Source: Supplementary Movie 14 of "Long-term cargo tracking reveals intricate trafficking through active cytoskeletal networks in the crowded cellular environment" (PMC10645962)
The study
The authors use interferometric scattering (iSCAT) microscopy, which detects scattered light without labels, to follow cargos moving along the cytoskeleton in live COS-7 cells (monkey kidney fibroblast line).

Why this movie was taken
It follows a "dimeric cargo", two cargos that travel as a pair, in a small area of a cell. No drug treatment is stated for it. Grey levels are iSCAT contrast, not fluorescence. The two panels are unlabelled; they appear to be the same area as static-background-removed iSCAT (left; shows static and moving structures as bright or dark) and time-differential iSCAT (right; suppresses stationary material, so a directionally moving cargo appears as a paired bright and dark spot, and slow or paused cargos fade). This left/right assignment is inferred from the paper's methods and the look of the frames. Imaging was at 50 Hz; the printed clock runs from 12.00 to 42.00 s. The scale bar length is not given in the text available.

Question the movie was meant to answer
How do the two cargos of a pair move and stay arranged relative to each other during transport?

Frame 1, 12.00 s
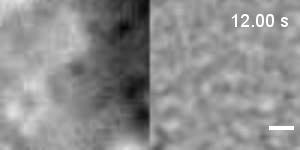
This is a small patch of cytoplasm in a living COS-7 cell, where vesicles and other membrane-bound cargos share a crowded space with organelles and the cytoskeleton. In such cells, kinesins generally carry cargo toward microtubule plus ends and dynein toward minus ends, with myosins working on actin. Cargos typically alternate between runs and pauses as motors engage, oppose one another, or meet filament crossings and obstacles. Two cargos travelling as a pair could be tethered to each other, or could simply follow one track. A tethered pair should keep its spacing and start and stop together, perhaps swivelling about its own axis, whereas independent cargos should drift apart.

At the start, no cargo is clearly in directed transport: the time-differential view holds only faint mottling, with no bright-dark spot pair standing out. The static-background-removed view shows a few compact bright bodies gathered around a small dark centre in the paler cytoplasm, a dark spot near the middle of the patch at the border with darker cytoplasm, and several larger dark bodies beyond it. Any of the compact bodies could be a paused cargo, since a cargo that stays put leaves no time-differential signal, but label-free scattering does not identify them. The faint mottling probably combines noise with small fluctuations of the cytoplasm.

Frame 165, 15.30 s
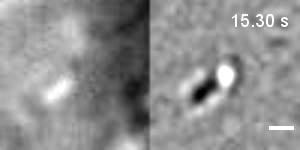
A strongly scattering cargo that had been parked in the paler cytoplasm now leaves and crosses the patch in a fast burst, the first of the movie. A compact bright body sits still beside a small dark centre until about 14.8 s; that site then empties as the bright cargo appears up and to the right, about 1.8 scale-bar lengths away by 15.18 s. It covers that in roughly 0.4 s, which suggests motor-driven transport, probably on a microtubule, although neither motor nor track is visible. The first part is so abrupt that the cargo could also have passed briefly through a depth of low contrast.

At 15.18–15.30 s the cargo rests as a rod about 1.2 scale-bar lengths long, lying nearly along its path, with two weak maxima toward its ends. Since it is not moving, the length is not motion blur, so it fits two close partners in single file, although one elongated cargo remains possible. The time-differential view runs about half a second ahead: its dark imprint matches this rod, and its rounder leading spot marks a further short step up and to the right. Rod and leading spot are therefore not separated partners. The central dark spot stays in place and is not this cargo.

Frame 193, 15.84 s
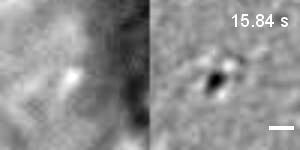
The cargo does not run on smoothly: it stands for about half a second as a rod, takes one short step, and then creeps. In the static-background-removed view the rod holds its place and angle until 15.66 s; by 15.72–15.78 s it has shifted about half a scale-bar length up and to the right and become shorter and slightly steeper. The time-differential view, which runs about half a second ahead, shows the creep that follows: its leading spot advances by less than half a scale-bar length over 0.54 s, mostly upward, and shrinks from intense to faint. Reduced motor force, opposing motors or a crowded stretch of track could each cause this; the movie does not distinguish them.

The shortening from rod to compact body, with a brighter peak, suggests that the pair swings partly end-on or that the two images overlap as the partners close up. The dark imprint weakens at about 15.66–15.72 s because old and new positions overlap during the step, so that flicker need not mean a contrast change. There is no sign that the partners separate.

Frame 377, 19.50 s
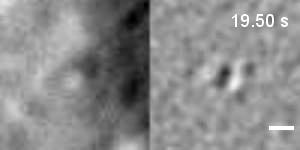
The cargo's outward travel ends, and the cargo then loses contrast rather than running back. Its compact bright body fades in place from about 16.3 s to below half its strength by 16.7 s, leaving only a faint streak reaching just below it. The dark time-differential spot at 16.44 s marks this fading, and the bright spot below it marks the streak, so the earlier pattern is mostly not a reversal. In iSCAT, contrast depends strongly on a particle's height [PMC11544927], so a tilt or a change in depth is the likeliest cause. At 17.04 and 17.70 s the time-differential signal is almost absent, which fits a standing cargo.

By about 18.5 s a compact bright body is back, roughly a third of a scale-bar length from where it faded and to the side of the incoming path. It then shifts left and right by only about a sixth of a scale-bar length, giving the weak signals at 18.90 and 19.50 s. Opposing motors, a filament crossing or a loose tether could each hold it with this small freedom.

As the bright body returns, a dark body just above it deepens, about two-thirds of a scale-bar length away. That could be the second partner at a depth where its contrast is inverted, or a separate organelle; the movie does not decide.

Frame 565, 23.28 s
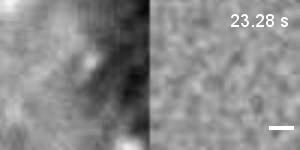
The pair's bright body changes place once more and then settles into a pause of at least about two seconds. In the static-background-removed view the old body stays where it was while a second bright spot comes up about one scale-bar length away, up and slightly to the right. Both are visible together for a moment at about 20.64–20.76 s; the old one then fades and the new one doubles it in brightness by 20.9 s. A cargo simply gliding between the two sites should occupy one place at a time, so this looks more like brightness passing from one partner to the other, or like a tilt or depth change that swaps their contrast, than like a clean run. A fast step with one partner ahead of the other remains possible.

The time-differential signal agrees: it is intense and bright at 20.16 s and longer and bent at 20.76 s, without an equally strong dark imprint. The dark body that lay just above the old site weakens as the new bright spot appears close by, which fits a partner whose contrast flipped.

From 21.42 s the time-differential view is nearly blank and the bright body holds its position, with a faint tail below. That fits two unequal partners staying together, though they remain unresolved. Opposing motors, a tether or an obstacle could hold them here.

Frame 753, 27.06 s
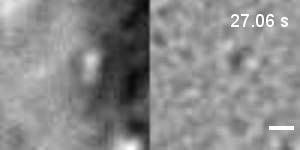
The paused cargo now pivots almost in place, the clearest sign yet that two joined partners are turning about each other. At 25.14 s the time-differential view shows four alternating lobes. If bright marks the new position, as in the first run, the upper end swings left while the lower end swings right, a counterclockwise turn. The signal is nearly gone at 25.80 s, and a second burst at 26.40 s again shifts the upper end left, with a weaker change below, so the turning comes in bouts.

The other view agrees: the body goes from tilted at 24.54 s to nearly upright at 27.06 s, with little net travel. Its brighter upper and dimmer lower parts probably correspond to the two partners, although one rigid, elongated cargo could look similar.

The bouts could come from motors pulling on one partner while the other is anchored, or from a loose tether yielding to thermal or cytoplasmic forces. The weak signal at 27.06 s suggests only a small further adjustment.

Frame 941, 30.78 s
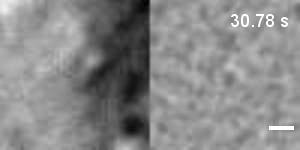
The held pair goes through a vigorous bout of reorientation without leaving its stopping place, then falls quiet. In the static-background-removed view its long axis tips from nearly upright at 27.6 s to leaning right by about 28.1 s, recovers part of the way at 28.8 s, and then settles into a stronger lean of about 45 degrees by 29.5–30.8 s. The earlier counterclockwise turn is therefore undone, and the pair ends with a net clockwise swing. The time-differential signal follows the bouts: side-by-side elongated lobes strongest near 28.32 s, a curved multi-lobed pattern at 28.92 s, near silence at 29.52 s, another burst around 29.7–30.2 s, and nothing by 30.78 s.

The body also loses about a third of its contrast by 29.5 s, beside a tilted dark streak that deepens at the 30.18 s burst. A partner tipping in depth could dim one signal and invert another, although an adjacent tubule or filament could also explain the streak.

Rocking in both directions about a nearly fixed place fits a tether or anchor that permits swivelling, with motors or cytoplasmic forces pushing it. In other cells, paused endosomes also rotate in sudden steps, attributed to motors binding and letting go [PMC11304332]. There is no sign that one partner leaves.

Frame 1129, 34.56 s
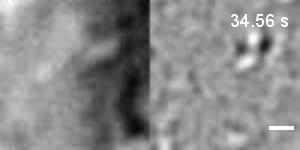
The pair moves off again in a short, strong step, and here its two partners probably become distinguishable. The bright body regains contrast at 31.2–31.7 s, so its earlier fading fits a reversible tilt or depth change better than departure of a partner. At 32.04 s the time-differential view shows one intense bright spot beside two dark imprints, and by 32.58–32.70 s two bright-dark pairs, both shifted rightward, as expected if both partners moved together. The static-background-removed view agrees: at 32.64 s the body is stretched into a rod with two maxima about two-thirds of a scale-bar length apart. The pair as a whole advances by about two-thirds of a scale-bar length.

The motion weakens at 33.30 s, and an elongated signal at 33.96 s suggests a sideways shift. By 34.56 s the pair lies much flatter, about 30 degrees from horizontal, and is again rod-shaped. The four alternating lobes at 34.56 s then show it swinging back: the leading view has the right end moving up and the left end moving down, a counterclockwise turn. The repeated rod length supports a flexible link, probably with motors pulling and thermal or cytoplasmic forces rocking it, though one rigid, elongated cargo remains possible.

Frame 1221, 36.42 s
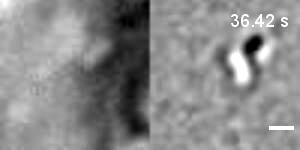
The pair settles into a short pause, then breaks out of it with the strongest displacement since its earlier moves. Swivelling dies away first: the four-lobed signal fades by 34.86 s, and at 35.16–35.46 s a weak, elongated bright-dark pair suggests a small sideways shift to the left. In the other view the body steepens, then partly leans back, and by 35.76–36.12 s motion is almost absent.

At 36.42 s an intense, slightly bent rod appears below and to the left of a strong dark imprint, about one scale-bar length away, so the pair has probably started back toward the side it came from. The rod slants opposite to the paused body, which suggests that the pair turned as it left. A retained tether fits, as does sudden release by motors that overcame an anchor or opposing motors.

The second bright lobe and the smaller imprint cannot come from translation alone, so tilting or depth change probably contributes. The other view still shows the old position, consistent with its lag.

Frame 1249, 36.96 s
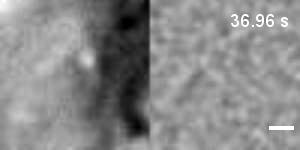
The pair's burst proves brief: it is a single step with a turn, completed within about a quarter of a second, followed by a renewed pause. In the static-background-removed view the rod still lies at its old site at 36.60 s; by 36.84 s a compact bright spot stands about half a scale-bar length down and to the left and stays there. The time-differential view, running about half a second ahead, had already reached this place: its intense rod hardly moves at 36.48–36.66 s, resolves into two lobes about three-quarters of a scale-bar length apart, and vanishes by 36.84 s as the other view catches up.

The upper lobe matches the compact bright spot. No equally bright partner stands below it, but the formerly dark cytoplasm just below brightens partly as the spot arrives, where the lower lobe lay. The second partner is therefore probably still there at low contrast, having swung under the first or tilted in depth, although a diffraction fringe could contribute. That makes separation unlikely. The pair's axis would then have turned from leaning right to leaning slightly left during the step. An anchor, opposing motors or an obstacle could have stopped it, so the return toward the starting side was only a short move.

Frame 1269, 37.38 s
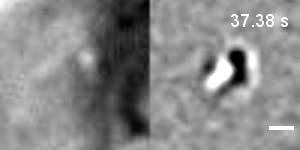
The pair sets off again after standing for about two-thirds of a second, and its two partners appear to leave one after the other. The time-differential view is blank for only about 0.2 s, but it compares moments about half a second apart, so the standstill is longer than the blank; the compact bright spot in the other view has not moved since 36.84 s. Leading motion begins near 37.02 s. By 37.08–37.14 s the upper partner is about to shift down and to the left, leaving one compact dark imprint where the other view still holds the bright spot. From 37.20 s a second imprint strengthens below the first, while the bright signal lengthens into a slanted rod by 37.38 s.

The imprints lie just under one scale-bar length apart, as the partners did before, and the lower end of the rod has moved farther, so the pair probably swings clockwise as it travels. This delay fits a compliant link, with motors pulling one partner and the other catching up. The time-differential view blends several tenths of a second, so part of the rod's length is swept path, and diffraction rings or a depth tilt could add to the second imprint.

Dim brightness does persist below the compact spot throughout the pause, so the missing partner was probably still beneath its companion.

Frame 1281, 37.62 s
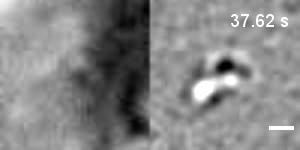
The pair keeps travelling away from its pause site, down and to the left, and its axis swings clockwise as it goes, which supports the turn suggested in the previous note. In the time-differential view the leading signal moves on by roughly three-quarters of a scale-bar length while the steep rod flattens steadily. The other view, about half a second behind, confirms the departure: the compact spot starts to shift at 37.56 s and has lost about half its contrast by 37.62 s.

By 37.62 s the time-differential signal ends in two unequal bright lobes slightly over one scale-bar length apart. The smaller lobe is not a reliable partner. It lies where the other view now shows a dark patch strengthening just below the pause site, so it more likely marks that dark feature about to disappear. The gap between the lobes therefore does not show that the link has stretched.

The dark patch could be a partner at inverted contrast, trailing close behind, or a diffraction fringe of the departing body. Motors on one track, probably a microtubule, could be drawing both partners along; nothing here shows that the pair separates.

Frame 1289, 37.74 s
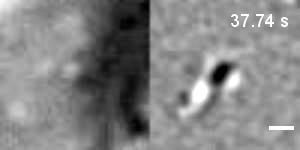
The pair is still moving down and to the left but is slowing, and its leading body is reshaping more than it travels. The leading bright signal advances by only about one-sixth of a scale-bar length, and the dark imprint closes on it slightly. The signal also narrows, steepens and extends a faint curved tail ahead and below, which could be the second partner emerging at low contrast, a swivel, or a diffraction fringe. Because this view blends several tenths of a second, the tail could also be the first trace of a further move.

The lagging view now regains a bright spot where the imprint lies, so the imprint marks the pair's recent position. The dark patch beside that spot coincides with the smaller bright lobe, which shifts slightly away from the travel direction. That lobe is therefore probably the trace of a dark feature being vacated, perhaps a contrast-inverted partner or a fringe. Separation is not shown.

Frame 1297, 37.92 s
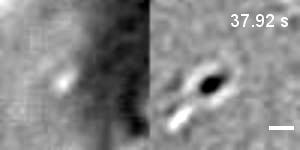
The pair's slowdown ends in an abrupt jump down and to the left. The front of the time-differential signal advances by about one and a half scale-bar lengths in 0.18 s, several times faster than just before, and the gap to the trailing imprint widens to about two. The leading signal lands where the cargo was parked before its first run, so the pair appears to be going back to its starting site along nearly the same line. One track, probably a microtubule, fits that well. Sustained motor pulling, release of a strained link or anchor, or a passage through a depth of low contrast could each make the last part look so sudden.

At 37.80 s two bright lobes lie in line, about one scale-bar length apart, and the rear one then fades, leaving a narrow rod by 37.92 s. The lobes could be the partners in single file, but this view blends several tenths of a second, so they could equally be the pair's positions before and after the jump.

The lagging view shows a brightening, elongated body at the imprint's location, supporting one continuous route. Bright flanks now border both sides of the imprint and are probably diffraction fringes. Nothing here shows separation.

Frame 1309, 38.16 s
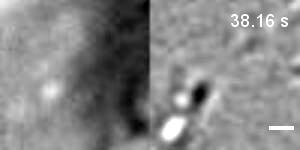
The pair has halted after its jump: in the time-differential view, which runs about half a second ahead, the leading signal shifts by less than half a scale-bar length in 0.24 s, while the trailing imprint catches up. It stands where the cargo was parked before its first run. Loss of engaged motors, opposing motors, or something at that site that binds or blocks the pair could each hold it; the movie does not distinguish them.

The lagging view meanwhile shows the run itself. The bright body moves about two-thirds of a scale-bar length down and to the left, flattens to about 30 degrees from horizontal near 37.98–38.10 s, and then rounds up. The pair therefore swivels while it travels. In the leading view the narrow rod becomes a steeper oval, so it probably turns again as it stops.

A small, round bright spot condenses from the flank beside the imprint, just over one scale-bar length behind the leading signal. That spacing could suit a trailing partner on a flexible link, but the spot arises from a fringe and the lagging view shows no body there, so separation is not shown.

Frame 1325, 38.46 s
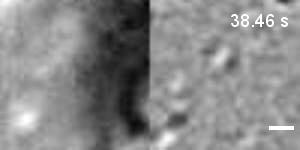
The pair is now standing near the site where the cargo was parked before its first run. The lagging view catches up with the jump: the body holds on at its old place until about 38.28 s and by 38.40 s stands about one and a half scale-bar lengths farther along. A single moment between, at 38.34 s, shows two bright spots in line with the path, just under one scale-bar length apart, so the partners may have gone one ahead of the other, although a body blurred by its own speed could look similar. The time-differential signal shrinks and dims as the imprint closes in, as expected for a pair that has stopped. Loss of engaged motors, opposing motors or an obstacle remain possible.

The small round spot beside the imprint stays put and fades instead of following, so it was probably a fringe rather than a trailing partner.

Meanwhile a weaker mover appears well behind, near the place where the pair had long been held, heading down and to the left. It is probably another cargo using the same or a nearby track; a detached partner cannot be excluded.

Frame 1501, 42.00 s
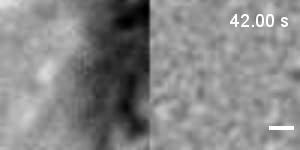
The pair leaves this patch after a stop of about two-thirds of a second, and a second cargo runs after it along nearly the same route, which supports a shared track, probably a microtubule. In the static-background-removed view the pair stays near the original parking site until about 39.06 s, jumps about one scale-bar length to the lower-left edge by 39.18 s, and is gone by about 39.7 s. The braking noted earlier was therefore a real pause, about as long as the one before the return run.

The follower appears close to the pair's former holding site at about 38.76 s, more than a second after the pair left it, and covers nearly three scale-bar lengths in about 0.6 s. It is a compact spot in the static-background-removed view; its long two-lobed time-differential signal is probably swept path, so it need not be a pair. It trails by three to four scale-bar lengths, far beyond the pair's usual spacing, so it is probably another cargo; a detached partner remains possible. It loses contrast partway along the route by 39.42 s, through slowing, a change in depth, or departure from the focal region.

From 40.26 s no directed run is evident. The compact bright body on the route at 42.00 s was already there before the follower passed and has only brightened slowly, so it is a stationary structure or a parked cargo rather than the follower. The movie thus supports largely coordinated travel with swivelling, but cannot prove a physical link.

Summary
In COS-7 cytoplasm, motors carry cargo along cytoskeletal tracks, but tethers, obstacles and opposing motors can interrupt transport. Here a compact, strongly scattering cargo, probably the pair, was parked in the paler cytoplasm until about 14.8 s. It then jumped up and to the right by about 1.8 scale-bar lengths in 0.4 s, stood for about half a second as a rod lying along its path, stepped on at about 15.7 s, and faded in place by 16.7 s. It returned to view near 18.5 s, and by 20.9 s its brightness had passed to a site about one scale-bar length farther up. There it stayed for about eleven seconds, rocking in bouts at about 25–30 s. It stepped on at about 32–33 s, swivelled again near 34.6–35.0 s, and began its return with a short step and a turn at 36.6–36.84 s. After a pause of about two-thirds of a second it ran down and to the left from 37.5 s, slowed, and jumped back to almost exactly its original parking site by 38.4 s. It paused there for about two-thirds of a second and left the patch at 39.1–39.7 s. A second mover followed nearly the same route. These times are from the static-background-removed view; the time-differential view runs about half a second ahead. Motors probably drove the runs, although neither motors nor tracks are visible.

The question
The movie answers this partly. The pair starts, pauses and leaves largely as one unit, while its axis changes. During standstills it is repeatedly seen as a rod about 1.2 scale-bar lengths long (15.2–15.6, 34.2–34.7 and 36.2–36.6 s), and it takes much the same form during the step at 32.6 s. At 15.3 and 32.6 s there are two maxima, roughly half to two-thirds of a scale-bar length apart. At other times it is compact, as expected if it turns partly end-on, its partners overlap, or one partner loses contrast. Its axis rises from about 55 to 80 degrees at 25–27 s, falls to about 45 degrees by 29.5 s, lies near 20–30 degrees at 34.6–34.8 s and is back above 60 degrees at 35.0 s. The swivelling is therefore real and goes both ways. It lies along the path during the first stop, and turns clockwise as the return run begins. A recurring length with a changing angle favours a linked pair. However, the partners are never continuously resolved, contrast depends strongly on depth [PMC11544927], and the time-differential view blends several tenths of a second, so its lobes can be swept path. One elongated cargo, or temporary dimming of one partner, cannot be excluded.

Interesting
First, the cargo leaves a site, spends over twenty seconds away, and comes back to within about a tenth of a scale-bar length of it (14.8–38.4 s). Opposing motors on one track could explain this, since vesicles carrying both dynein and kinesin reverse without added regulators in reconstitution [PMC10662051]; so could a site with something that binds cargo. I am confident of the return, less so of continuous identity while it was faint, and not of its cause. Simultaneous microtubule imaging and acute kinesin or dynein inhibition would test it.

Second, reorientation comes in bouts and also accompanies the return step. In other cells, endosomes rotate in sudden steps during both pauses and runs, attributed to exchange of motors [PMC11304332]; the pair might be doing the same, or rocking passively on an anchor. I am confident of reorientation, but the link to release is a guess from one event. Many holds should be compared, with actin and microtubules labelled, and with actin or microtubules disrupted.

Third, a second, compact mover starts close to the pair's holding site more than a second after the pair has gone, and follows nearly the same route (about 38.8–39.4 s). A shared track is likely; release of a queue or a detached partner is less certain. Two-colour cargo labelling with full-rate tracking would distinguish them.

